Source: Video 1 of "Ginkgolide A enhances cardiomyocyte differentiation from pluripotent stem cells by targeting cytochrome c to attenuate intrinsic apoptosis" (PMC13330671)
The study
The authors direct human pluripotent stem cells towards heart muscle cells in 2D culture on Matrigel, using a timed series of small molecules and growth factors. They add plant compounds from Ginkgo biloba and test what these do to differentiation and cell survival.

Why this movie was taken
It is part of a test of several ginkgolide A doses (0 to 200 µM, present throughout differentiation). This culture received 100 µM and was filmed on Day 5, during the step with BMP4 and FGF10 (from Day 4). It is a single transmitted-light view of a dense cell layer, with no fluorescent marker shown; the colour tint is not a label. The supplement does not say whether these are the unedited line (CB0003) or its TNNT2-mCherry reporter derivative. There is no control panel, printed clock or scale bar; frame interval and magnification are not stated.

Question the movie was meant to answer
What is the state of the treated cell layer on Day 5, and is there any movement in it, and if so where and with what pattern over time?

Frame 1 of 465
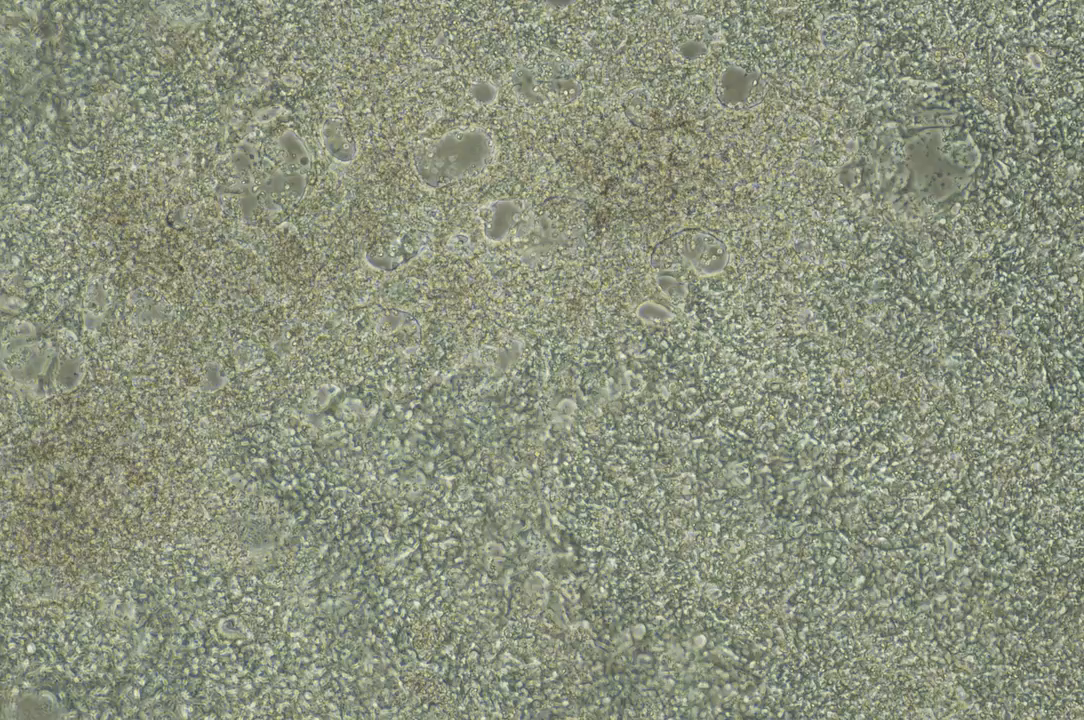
The culture is a crowded, continuous sheet of human pluripotent stem cell derivatives on Matrigel, one day into the BMP4 and FGF10 step with 100 µM ginkgolide A present. In other cardiac protocols, cells at about this stage are passing from mesoderm to cardiac progenitors, driven by timed Wnt, BMP and FGF signals. Beating comes later, once sarcomeres are assembled and electrically coupled cells fire calcium transients together; it often starts around a week or later. The movie therefore asks whether this layer already moves, and whether any movement is rhythmic and shared between neighbours, as contraction would be, or slow and irregular, as in crawling cells or drifting debris.

At this moment the layer is confluent and probably several cells deep, because individual borders are hard to follow. Part of it is finely granular and compact, while neighbouring areas hold coarser, rounded or short elongated refractile cells, which may reflect differences in thickness, focus or cell state. Smooth, sharply rimmed spaces interrupt the compact region, some holding small round bodies. They could be gaps in the sheet or fluid-filled cavities, and the bodies could be loose or dying cells. Cell identity cannot be read without a marker, and one frame cannot show beating.

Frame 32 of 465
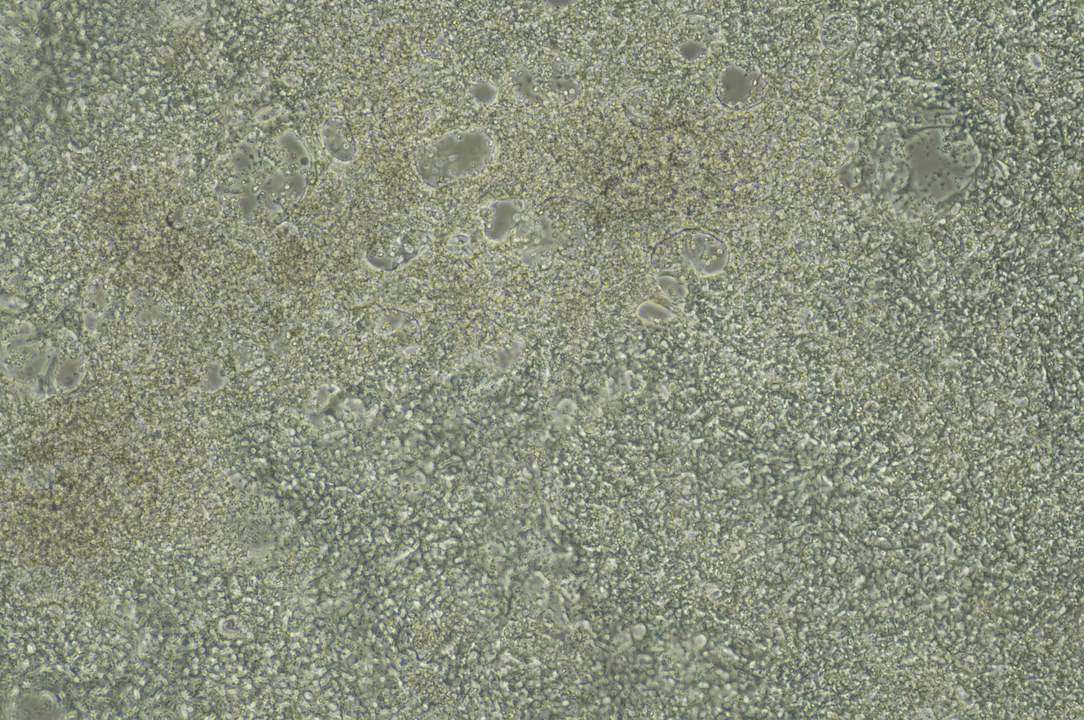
Small patches of the cell sheet shorten and let go once over this stretch, so part of this Day 5 layer is already contractile. The cells settle to rest by about frame 8, are drawn inward around several separate centres from about frame 16, hold the shortened state, and spread back by about frame 31. The shifts are tiny, at most roughly a twentieth of a cell's width, so the layer looks still by eye. Neighbours on opposite sides of a centre move towards each other, which points to local pulling; vibration or stage drift would carry the whole sheet one way.

The largest pulls lie among the coarser refractile cells and at their border with the compact, finely granular region. The big smooth spaces keep their outline and position, so the force is too local to reshape them. Actin and myosin in sarcomeres, triggered by calcium, are the probable motor, but no marker shows this, and one cycle does not yet establish a rhythm.

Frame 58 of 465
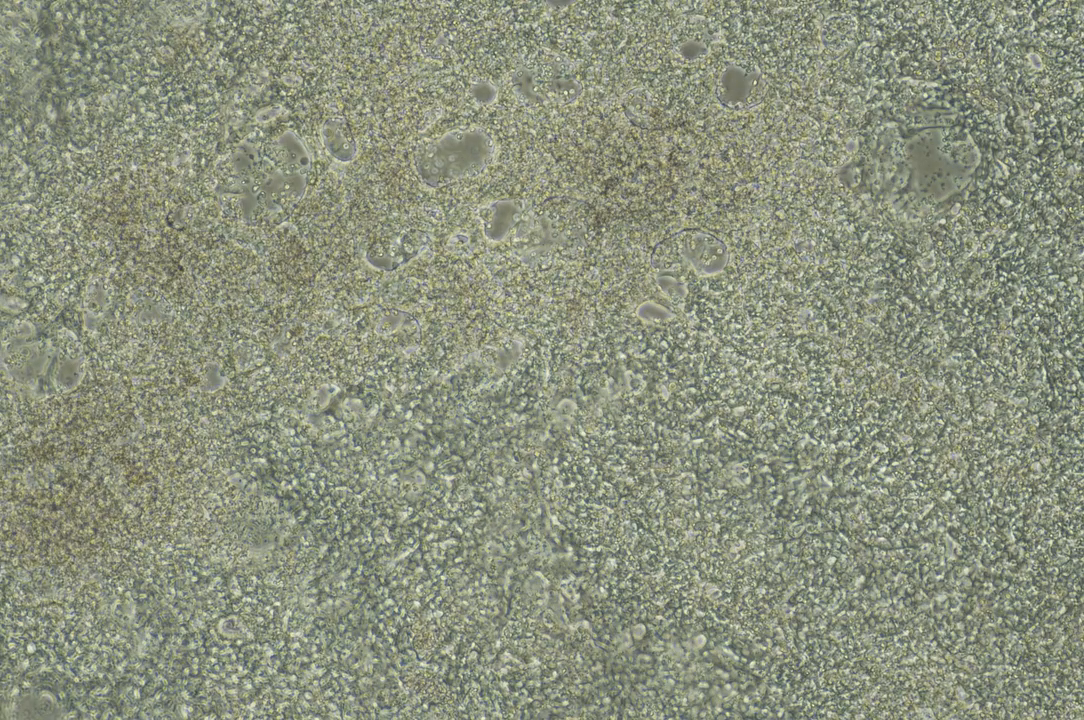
The same patches contract a second time, about 29 frames after the first, so the movement begins to look like a beat. The cells around the centres relax to rest near frame 39, shorten from about frame 45, are fully drawn in near frame 53 and are still mostly contracted at frame 58. The same places are disturbed again and the displacement is about as large as before, which random flicker would not produce.

Shortening sweeps across the layer with a delay. The cells on the flank beside the broad, speckled space in the coarse region pull first, and the patch deepest in the coarse cells on the opposite side follows several frames later. An electrical or calcium signal passing through gap junctions would give such a delay, though mechanical pull could contribute. The compact cells between the smooth spaces move less, and the spaces keep their shape and spacing, so this is a set of linked small twitches rather than one contraction of the whole sheet.

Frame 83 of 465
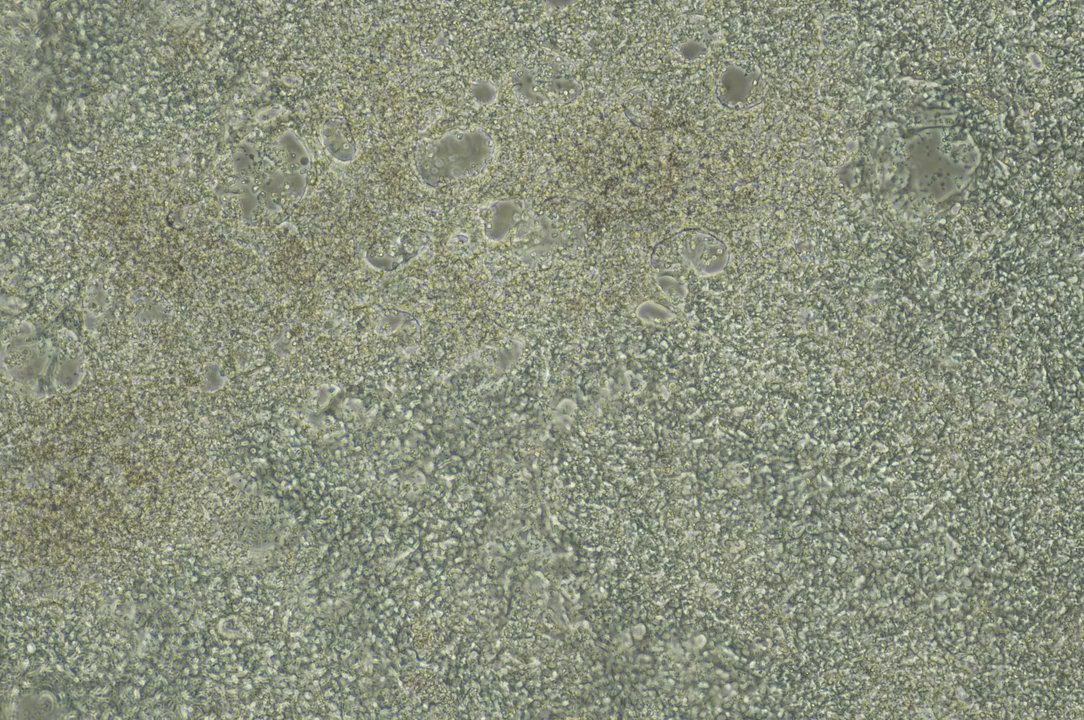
The cell layer relaxes from its second contraction by about frame 60, rests near frame 67 and shortens again from about frame 74, reaching full contraction near frame 83. The third beat keeps the spacing of the first two, about 29 frames, and the same patches take part, so the layer now shows a steady rhythm with a fixed set of contracting sites.

The cells are drawn in faster than they spread back, as expected when myosin pulls actively and the tissue then recoils as calcium is cleared. In the compact region, some cells near the cupped space take part weakly, while the large oval space and its neighbours keep their outlines because the displacement is a small fraction of a cell's width. The coarser refractile cells contain stronger centres. Any wandering of coarse texture elsewhere in the compact region is flicker on top of this beat.

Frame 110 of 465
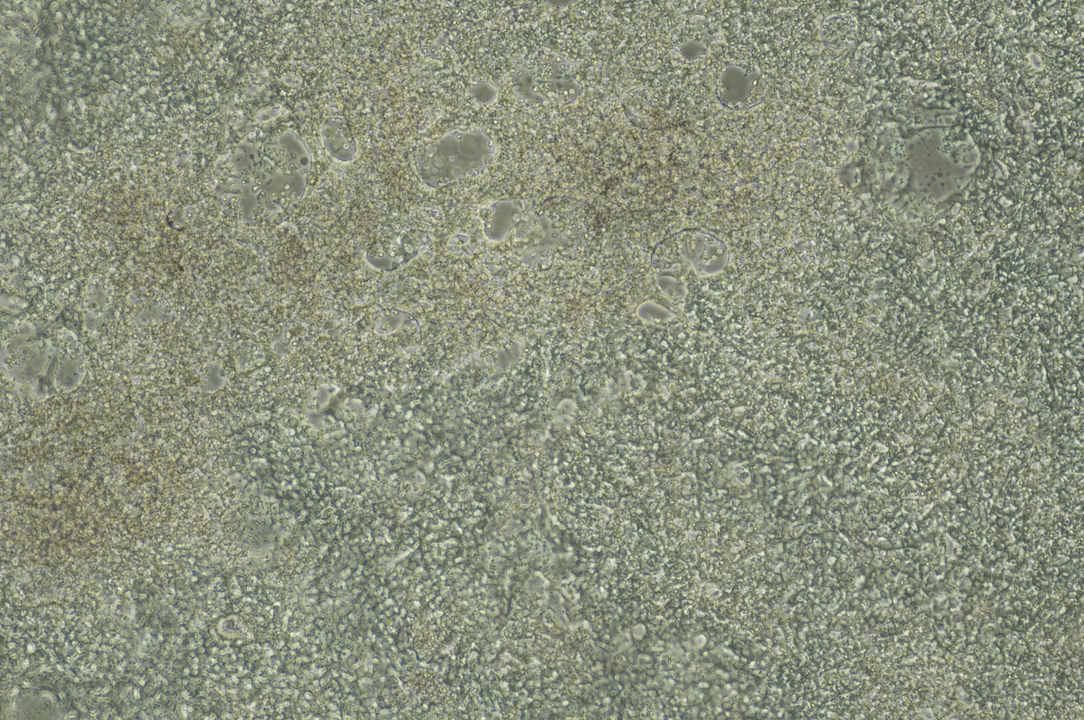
The cell layer lets go by about frame 90, rests near frame 98 and begins its fourth contraction at about frame 104, being almost fully shortened at frame 110. The interval remains close to 30 frames. If the clip was recorded at 30 frames per second, which is not stated, that would be about one beat per second.

Active patches lie close to the border between compact and coarser cells as well as within the coarse region, and each pulls its immediate neighbours inward by only a small part of a cell's width. The smooth spaces along the border therefore keep their shape and separation although contraction is happening beside them. Weak patches held in a sheet of mostly passive cells would behave like this. In the mouse embryo, too, nascent heart cells first beat in separate foci that generally share one rate (PMC5059139).

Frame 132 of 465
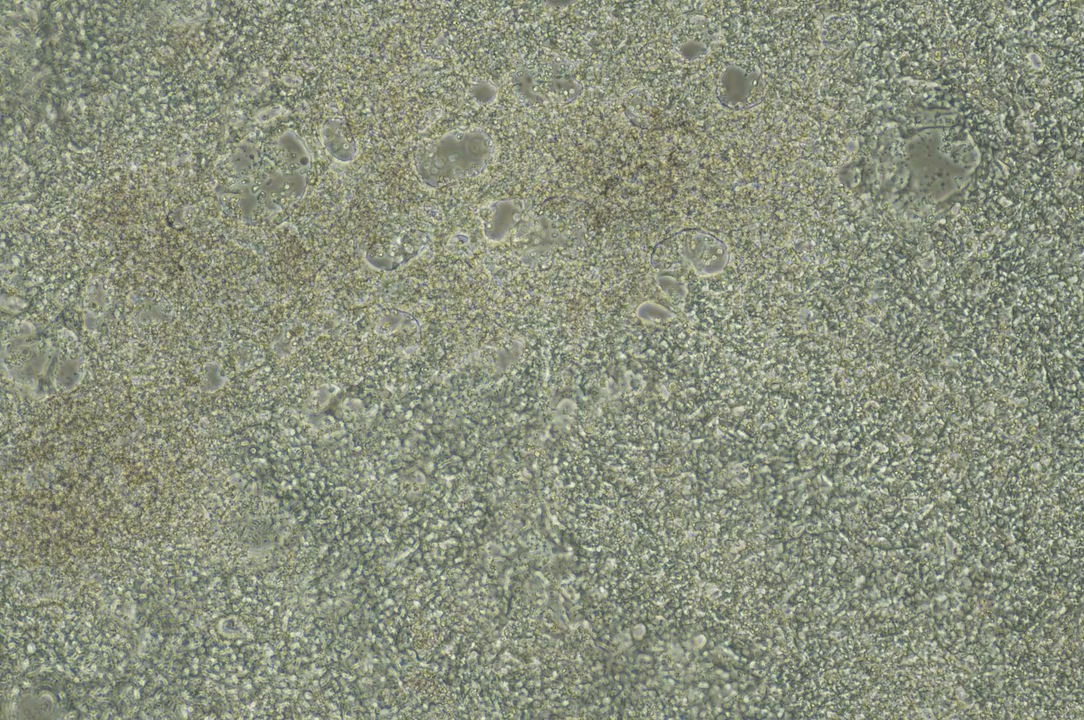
The cell layer passes through the second half of its fourth beat. The contracting patches are fully drawn in near frame 112, spread back by about frame 120 and reach their resting position near frame 127, and by frame 132 they are starting to shorten again. The relaxation brings the cells back to where they began, so each beat is elastic and leaves no lasting rearrangement.

The contracted state lasts about as long as the relaxed one, roughly 15 frames each, which is a broad, rounded beat rather than a brief twitch with a long pause. Slow calcium removal in immature muscle cells could explain that, but calcium is not imaged here. In the compact region the lobed and rimmed spaces and their enclosed bodies stay put, which shows the layer is attached and stays whole but says little about survival under ginkgolide A without a control.

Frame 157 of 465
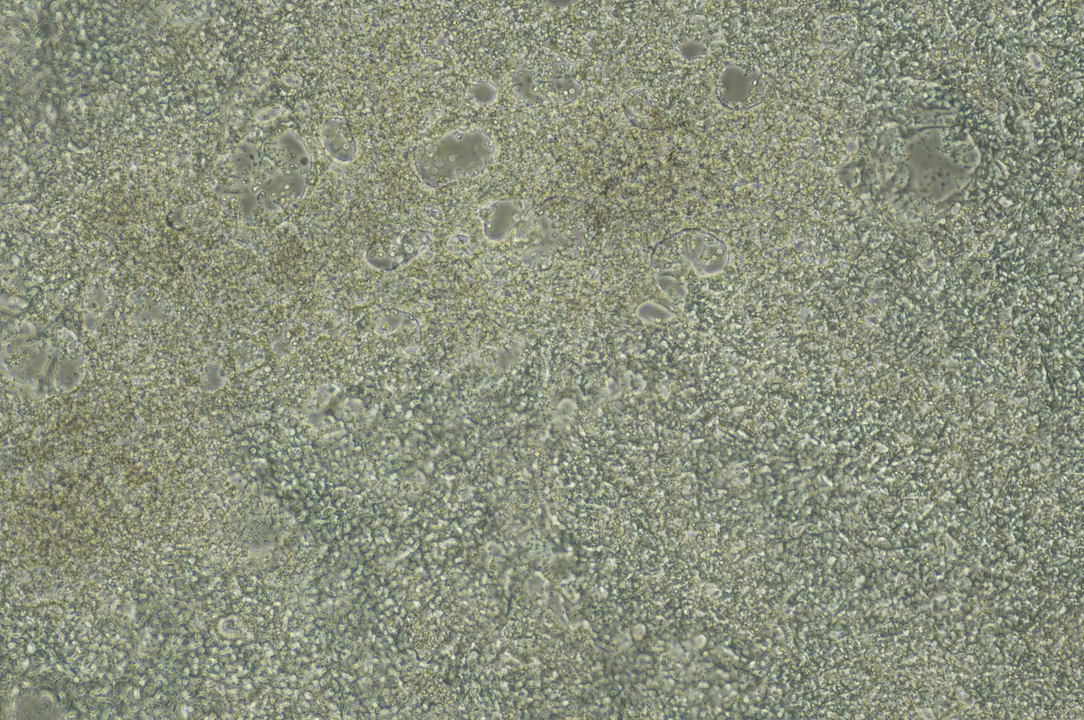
The cell layer makes one complete beat, its fifth. The patches shorten from about frame 135, are fully contracted near frame 141, have largely spread back by frame 150 and are at rest again at frame 156. Because the interval begins and ends near rest, comparing only its two ends would make the layer look motionless.

The flank beside the broad speckled space leads again, the coarse cells further along that flank and the centres at the compact border follow about three to four frames later, and the deepest coarse patch follows after about six. The same order from beat to beat fits a single leading site, inside or beyond this flank, whose excitation spreads through coupled cells. The rounded cluster at the border of compact and coarse cells keeps its position and barely moves with the beat, so it is neither a pacemaker nor a strong contracting site.

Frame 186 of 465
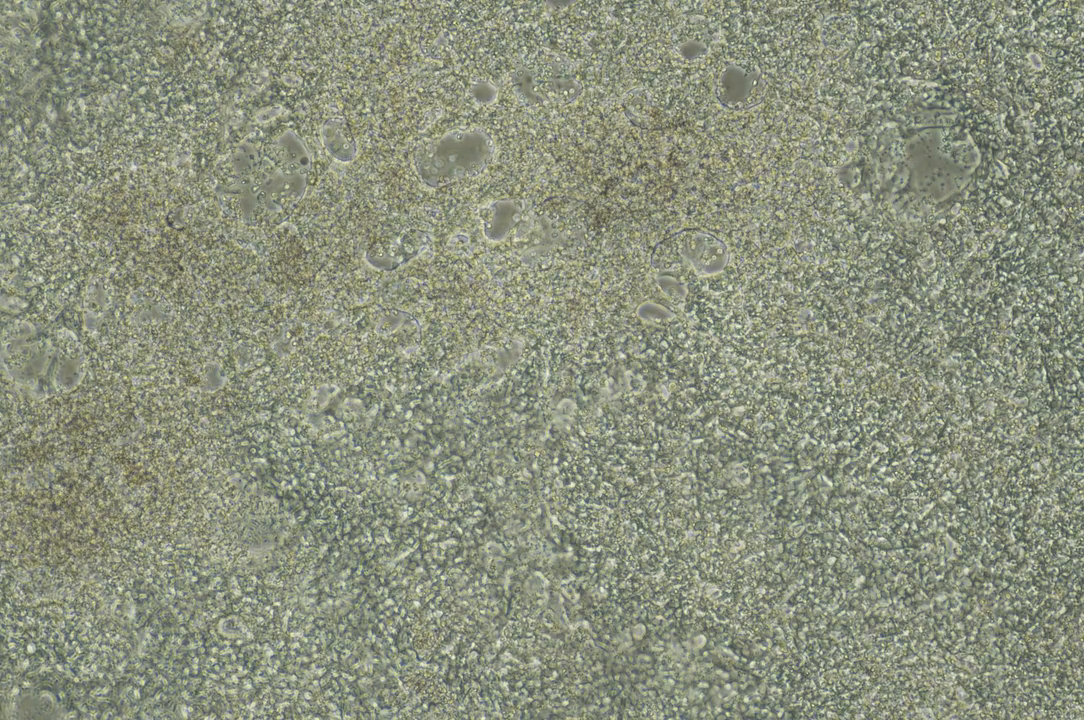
The cell layer completes a sixth beat, shortening from about frame 165, peaking near frame 170, relaxing by about frame 179 and resting at frame 186. Its size and spacing match the earlier beats, so neither the rate nor the strength is visibly changing.

The pattern does not simply follow where cells look thickest. The dark, dense patch of compact cells between the smooth spaces and the broad speckled space hardly moves with the beat, while the dense patch at the far edge of the compact region moves a little and several patches of coarser cells move clearly. Dense, compact tissue is therefore no sure sign of contractile cells in this field. The quiet patch may hold cells that have not yet built sarcomeres, cells of another fate, or cells too tightly packed to shift. The partitions in the subdivided space stay straight, so pulls around it are weak. Ginkgolide A's part in this cannot be read without an untreated culture.

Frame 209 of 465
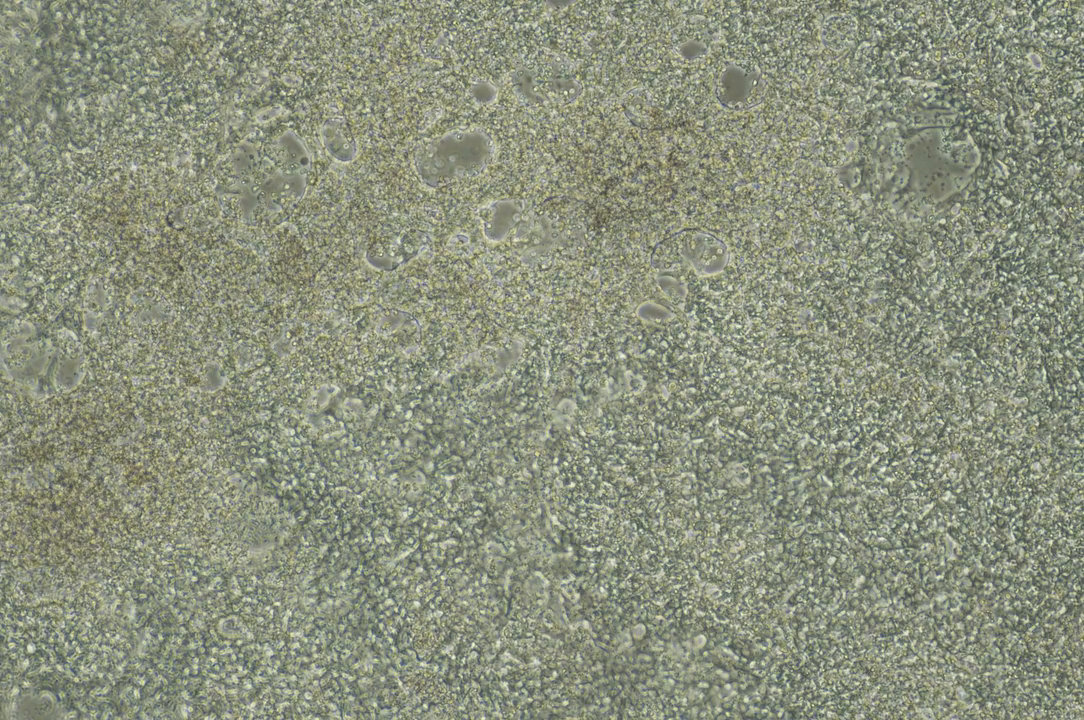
The cell layer beats a seventh time. From rest near frame 187 the patches shorten at about frame 194, are fully drawn in near frame 200 and are halfway back out at frame 209. Within the wedge of coarser refractile cells, a small centre pulls its neighbours inward in step with the rest, a few frames behind the leading flank.

This wedge lies beside compact cells that stay almost still, so cells on one side of the border shorten while those on the other are mostly carried or unmoved. The cupped space in the compact layer is near another weakly moving patch, and its edge shifts by a fraction of a cell's width without visibly changing shape. Contractile cells are thus scattered through the field and do not form one continuous muscle sheet, yet they keep a common rate, so they are probably connected through cells that do not visibly shorten.

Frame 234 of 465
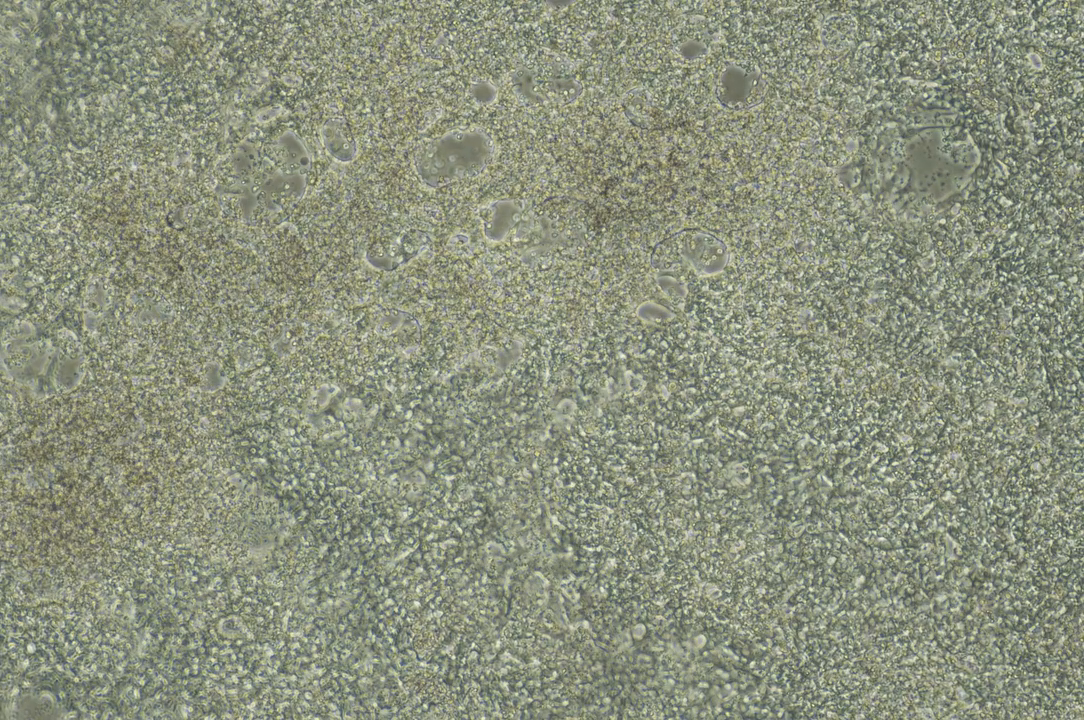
The cell layer rests near frame 216 and makes its eighth contraction from about frame 224, with the patches fully drawn in near frame 230 and still contracted at frame 234. The rhythm has held at just under 30 frames per beat through the first half of the movie, with little variation, as expected of a stable pacemaking site or group of cells.

In the compact, finely granular layer, the subdivided space and the oval one beside it keep their outlines through the beat, because the strongest pulls are elsewhere and small. A few round, refractile bodies over the coarse cells behave differently: they creep slowly in one shared direction without springing back, while the cells beneath stay in place. They are probably loose cells or debris carried by the medium, and their drift is separate from the beat.

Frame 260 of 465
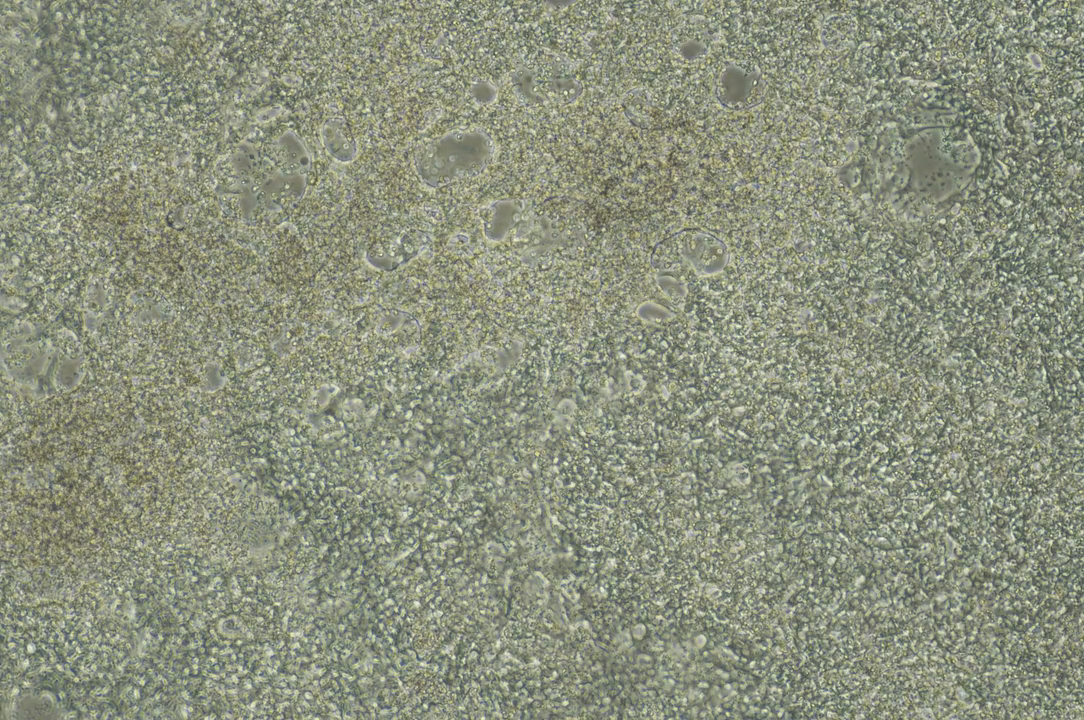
The cell layer relaxes from its eighth beat by about frame 239, rests near frame 246 and contracts for the ninth time, shortening from about frame 253 and reaching full contraction around frame 260. The active patches and their order are unchanged: the flank beside the broad speckled space first, the deepest coarse patch last.

The compact cells are not all silent. A patch near the small rimmed spaces on the side facing the coarse cells converges clearly, while the dense cells further in stay almost still. The spaces keep their shape, so the force is small or confined to a few cells at each site. The rounded cluster at the coarser border varies in shading along its cleft, but this wanders slowly and does not follow the beat, so it is better read as image or focus flicker than as contraction.

